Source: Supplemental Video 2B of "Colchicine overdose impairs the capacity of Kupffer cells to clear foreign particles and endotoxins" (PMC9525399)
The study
The authors give mice colchicine, a drug that prevents microtubule assembly, and use two-photon microscopy of the intact liver in living, anaesthetised mice to study Kupffer cells, the resident macrophages of the liver, which lie on the blood side of the sinusoids (liver blood capillaries).

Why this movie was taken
It is the colchicine-treated half of a pair; the other half is a control mouse. Recording was done 6 h after colchicine; the dose for this movie is not stated. Kupffer cells are marked red by a fluorescent anti-F4/80 antibody injected into the blood beforehand. Green-fluorescent 100 nm carboxylate-modified nanospheres were injected through a tail vein catheter during recording; 0 min is before injection. The paper does not say what the blue, cyan and white signals are in this movie. Single panel, with a printed clock running from 0.0 to 15.4 min over about 66 frames. Scale bar 50 µm.

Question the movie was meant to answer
How do the red-marked cells and the green nanospheres behave over time in a colchicine-treated mouse?

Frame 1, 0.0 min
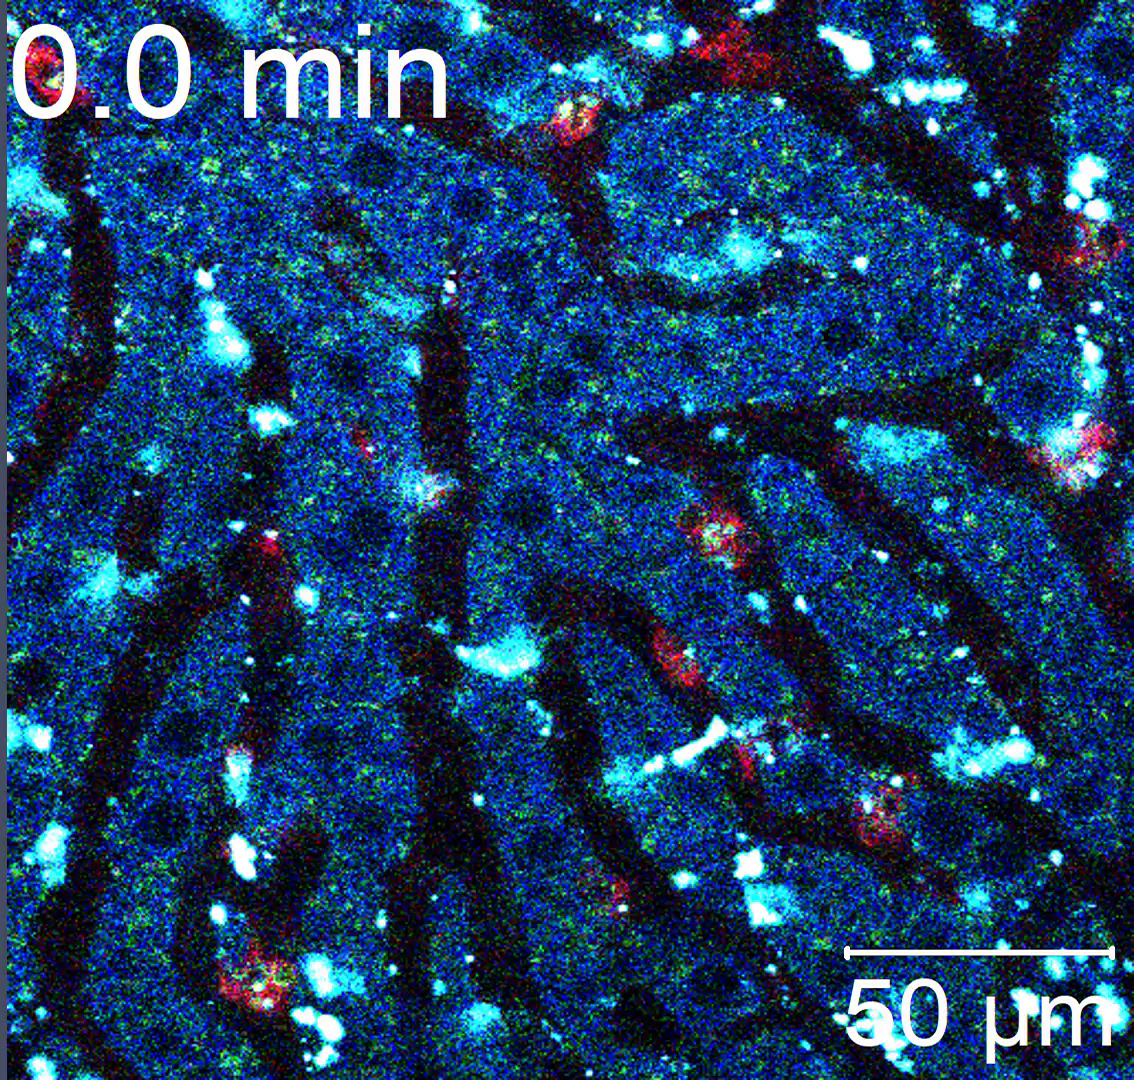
This is living liver, where plates of hepatocytes are separated by sinusoids, the capillaries that carry blood past them. Hepatocytes fill most of the tissue, with nuclei showing as dim round gaps in what is probably autofluorescence from metabolites such as NAD(P)H. The sinusoids run between the plates as dark, branching channels about a hepatocyte's width or less. F4/80-labelled Kupffer cells sit along these channels, where they normally catch particles from passing blood, engulf them and deliver them to lysosomes. The very bright patches and droplets beside the sinusoids are unidentified in the paper; they are probably vitamin A stores in stellate cells, possibly with other autofluorescent material.

The nanospheres will test whether these macrophages still capture blood-borne particles six hours after colchicine. Without microtubules, cargo transport and cell shape should suffer, although engulfment itself need not: cultured macrophages without microtubules still internalised beads but matured their phagolysosomes late (PMC9866147).

No nanospheres have arrived yet, and the sinusoid lumens are dark. Several Kupffer cells already contain signal in the nanosphere channel, as do scattered specks in hepatocytes, so this is probably autofluorescence and sets the baseline for judging uptake. The Kupffer cells look compact and patchy, mostly 10–17 µm long in this section. In the paired control mouse many stretch 20–50 µm along the sinusoids with branches, so the rounding here probably reflects colchicine, although one section per mouse cannot prove it.

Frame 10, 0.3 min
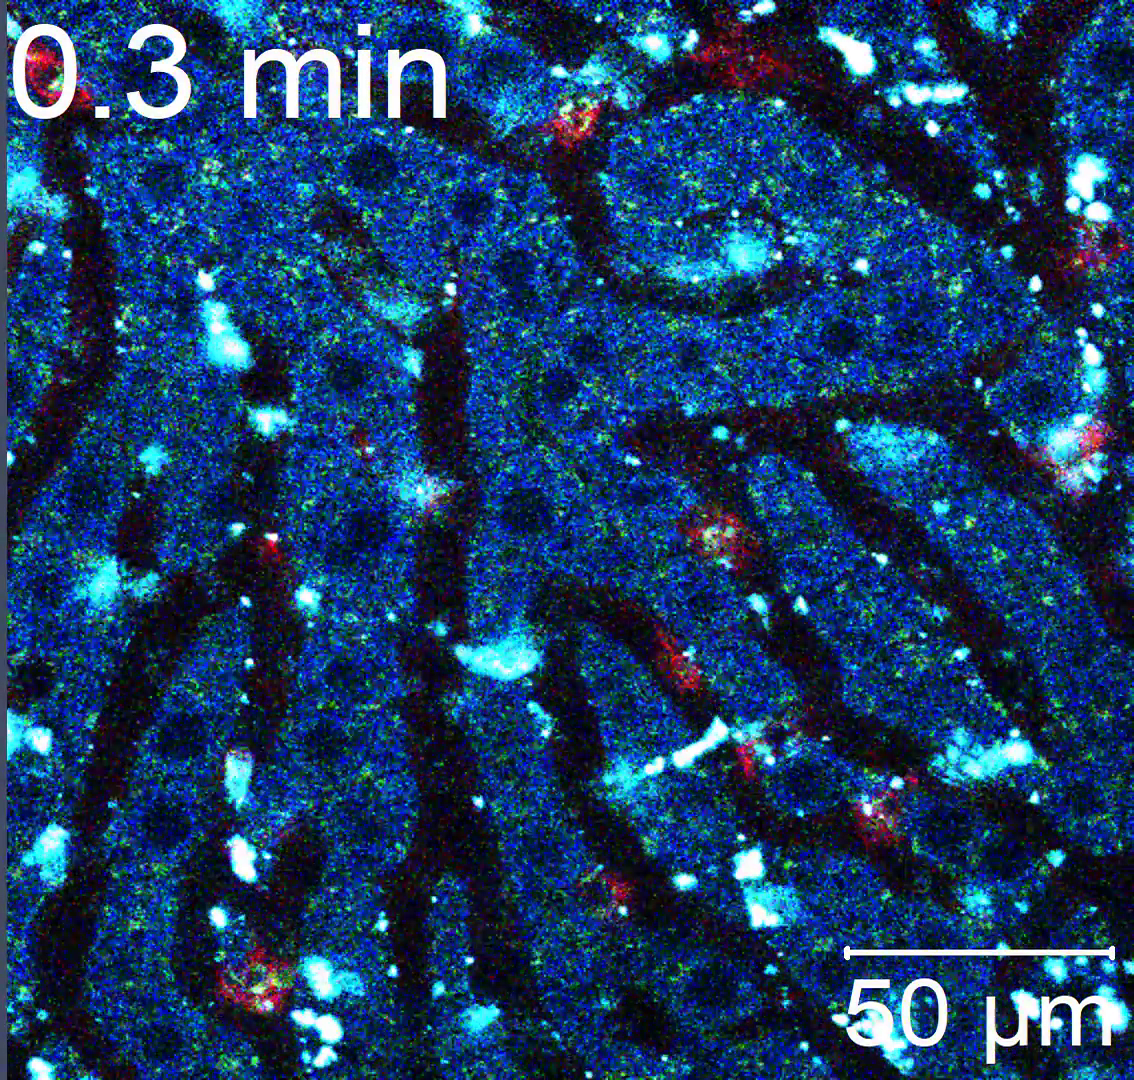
The liver is still in its pre-arrival state: no nanospheres have reached these sinusoids, whose lumens stay as dark in the nanosphere channel as before. The Kupffer cells hold their places along the sinusoids, and their outlines and F4/80 patches vary only as much as noise and slight breathing motion of the tissue would produce. Twenty seconds is too short to read that stillness as a colchicine effect, since resident Kupffer cells in untreated liver are also largely sessile.

The signal already inside several Kupffer cells neither builds up nor spreads while the blood remains empty. That supports the earlier view that it predates the injection, probably as autofluorescent material in lysosomes, so only a gain above this level should count as capture. The hepatocyte plates and the bright deposits beside the sinusoids are likewise unchanged.

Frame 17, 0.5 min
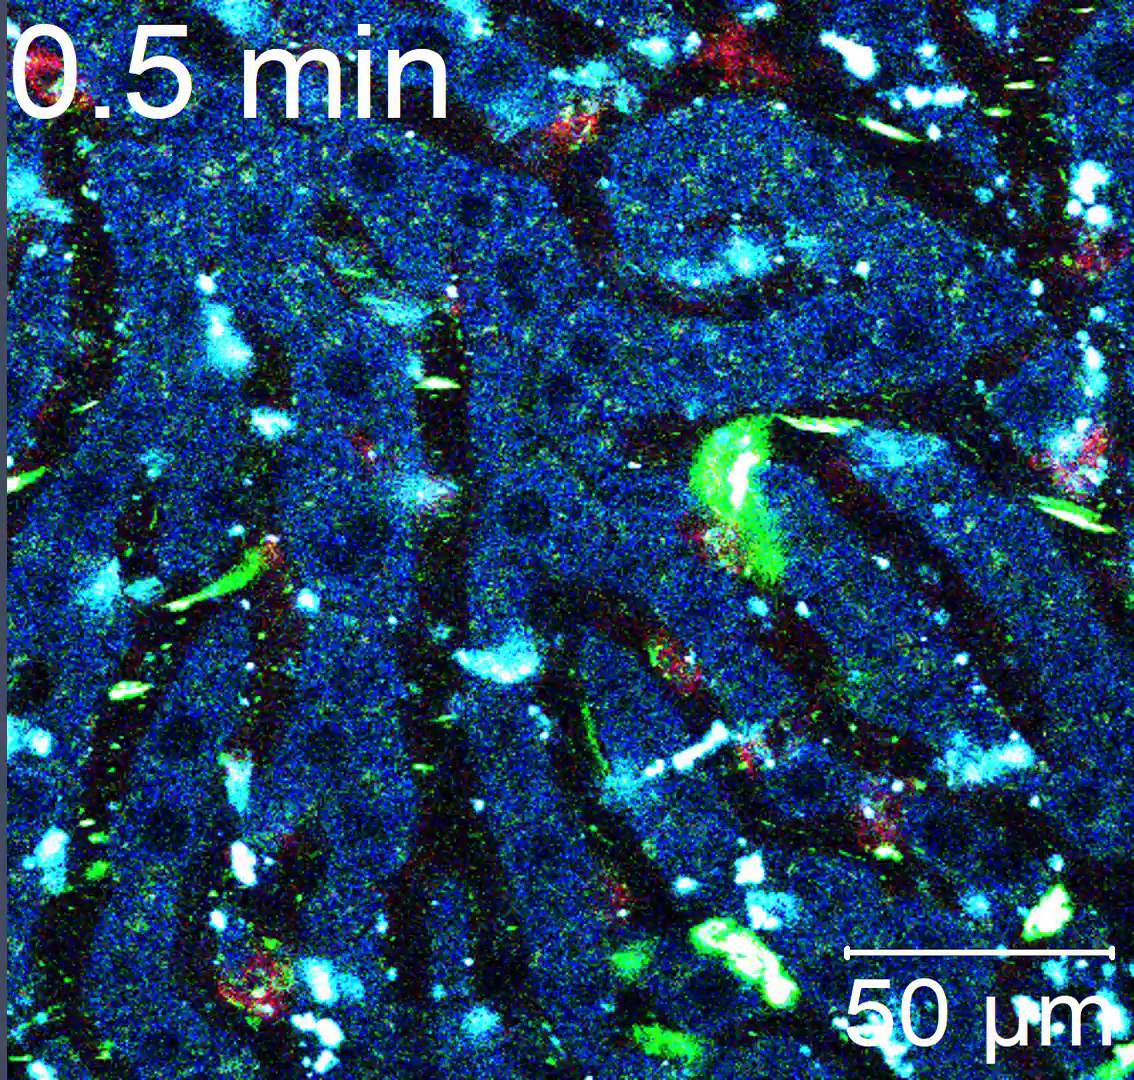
The first nanospheres reached the liver at about 0.4 min, and blood now carries them through most of the visible sinusoids, so these capillaries remain well perfused six hours after colchicine. Their lumens go from empty to full of specks and streaks within a few seconds. Most streaks never reappear in the same place, as expected for particles that move while the laser scans them.

Much of the signal travels in bodies micrometres across, some nearly cell-sized, far larger than single 100 nm spheres. These are probably aggregates, or spheres attached to platelets or other blood cells. Bodies of similar size also travel through the paired control liver, so they are not a product of colchicine. The large mass beside one Kupffer cell at a sinusoid branch has only just appeared and may simply be passing.

Capture may be starting: a small cluster stays against one Kupffer cell, and new specks overlie another. Contact lasting seconds suggests surface binding, but not yet engulfment. Hepatocytes gain no clear signal, so the spheres seem confined to the sinusoids.

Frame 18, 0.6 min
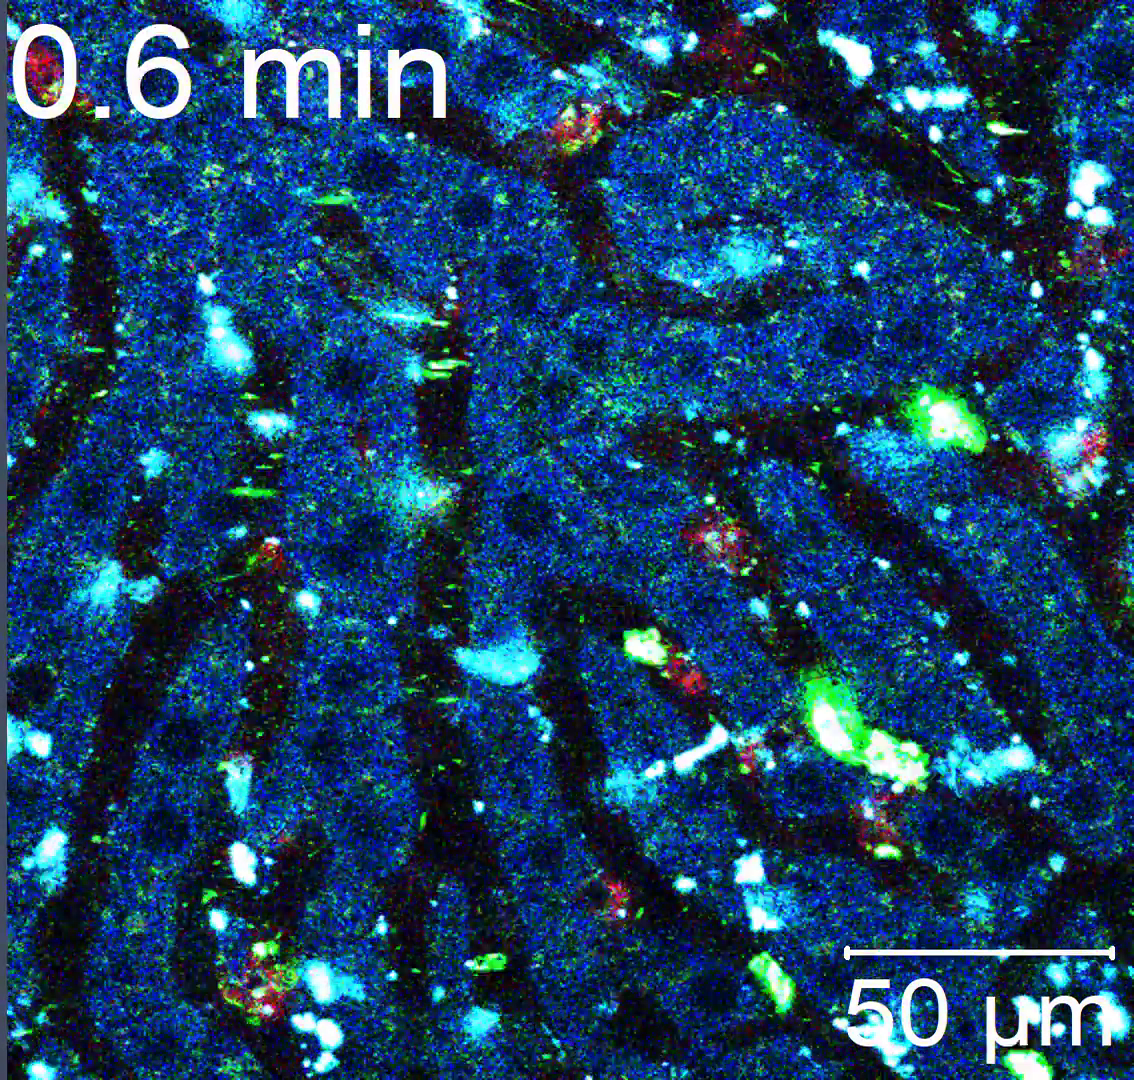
Blood is still bringing in nanospheres, and large particle bodies now move through or lodge in the sinusoids within seconds. The mass beside the Kupffer cell at the branch has gone, and that cell is left with little signal beyond its baseline, so it was passing contact rather than capture. A similar elongated mass now fills the sinusoid further along the same channel. It may be the same body slowed or wedged there, but one frame cannot show this; another has appeared in the neighbouring branch.

The best capture candidate is the Kupffer cell that held a small cluster: a compact, much brighter body now abuts that end of the cell. It could be growing by trapping more particles, or be a new arrival that will be washed off. Specks have also increased on two other Kupffer cells, and the cluster beneath a third persists, consistent with early surface binding. Engulfment is not yet resolved, and hepatocytes show no clear gain.

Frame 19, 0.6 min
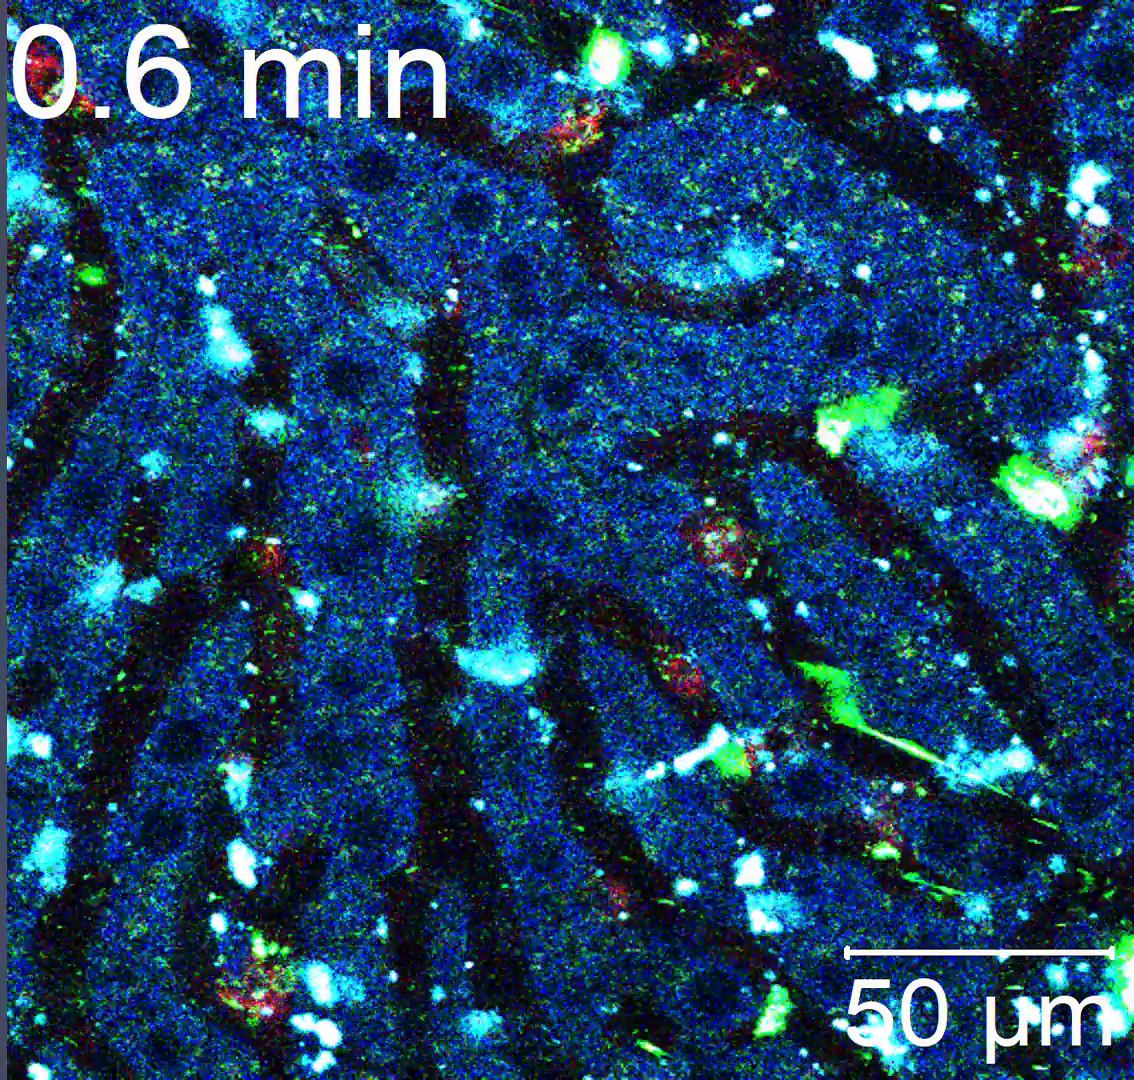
Blood flow is moving the large particle bodies on, so most of them are still in transit rather than captured. The mass that filled the sinusoid beyond the branch has lost its bulk and tapers into a thin strand along the channel. It probably broke free and sped off while the laser was scanning it, though flow could also have drawn out a soft aggregate still attached upstream.

The best capture candidate from the last note has failed: the bright body has left that Kupffer cell, so the contact was transient. A smaller body now lies further along the same sinusoid, beside another F4/80 patch, and may be part of it. Other large bodies have newly appeared near two more Kupffer cells, which nearness alone does not make capture.

Retention is more convincing in small deposits: the cluster beneath one Kupffer cell and specks on another hold their places despite flow, suggesting firm binding. Whether they are inside the cells remains unresolved.

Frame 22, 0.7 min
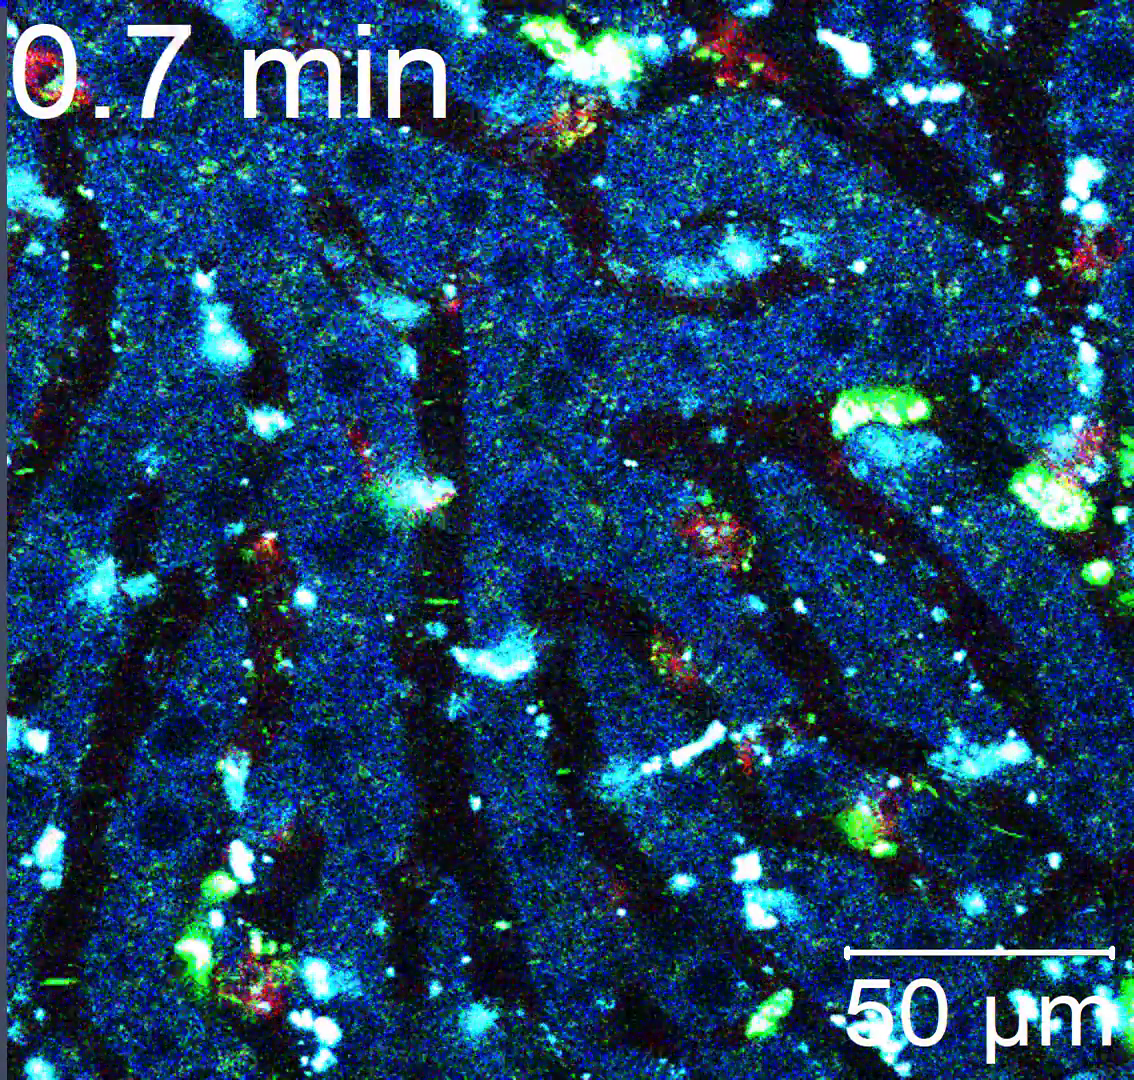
The sinusoids now seem to be sorting particles: some large nanosphere bodies have lodged while others still pass. The drawn-out strand was swept away within seconds, which favours a moving body over one anchored upstream. Two masses, one beside an F4/80 patch and one over a bright perisinusoidal deposit, stay put throughout, so the earlier view that most bodies are in transit needs qualifying. Both are roughly cell-sized, and one has dark round gaps, so they could be aggregates enclosing blood cells or cells coated with spheres. Neither overlaps F4/80 enough to count as Kupffer uptake.

Another body held beside a Kupffer cell, then vanished as a similar one appeared about 30 µm away against the Kupffer cell with the persistent cluster. It may have rolled there. The mass near the upper Kupffer cell has enlarged, and new bodies adjoin the lower one.

Kupffer cells also gain small specks along their edges, consistent with continuing surface binding six hours after colchicine; engulfment remains unproven. The deposit beside the central sinusoid, edged with faint F4/80, has brightened since 0.6 min in the nanosphere channel but not in the tissue autofluorescence. It is probably a Kupffer cell lying mostly outside the section and holding spheres.

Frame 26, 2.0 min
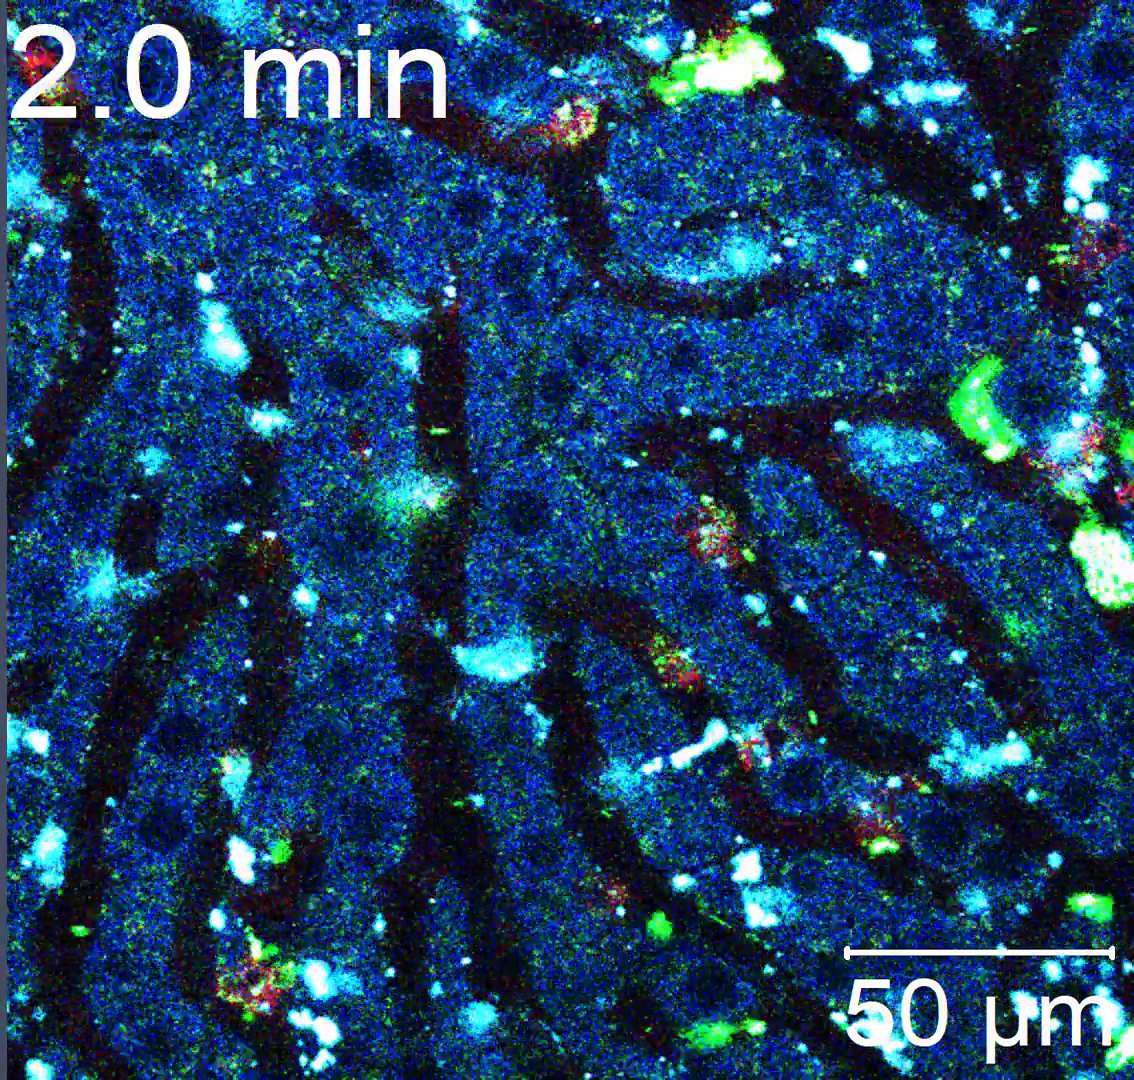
Large nanosphere bodies that seemed lodged are creeping along the sinusoids, so "lodged" in my last note was too strong. One slid about 20 µm off the perisinusoidal deposit, paused at a branch point as a triangle, then bent into a crescent entering the side branch. The body beside the F4/80 patch moved roughly 15 µm onward. At such speeds, far below blood flow, and with such shape changes, they may be leukocytes carrying spheres and crawling on the endothelium; soft aggregates pushed by flow remain possible.

The upper mass has moved about 25 µm and now covers another F4/80 patch. Its brightness hides the marker beneath, so contact is likely but uptake unproven.

Other bodies left two Kupffer cells by 1.0 min, yet small deposits stayed on both. Specks on several more also persist for over a minute, favouring stable capture, with some perhaps internalised. Passing streaks have fallen from roughly 10–20 per frame in the early wave to a few, suggesting that free particles are clearing from blood, though trapping elsewhere would contribute. A diffuse patch appeared by 1.0 min over a hepatocyte plate bordering a sinusoid. Its blur suggests spheres held above or below the section, not uptake by hepatocytes.

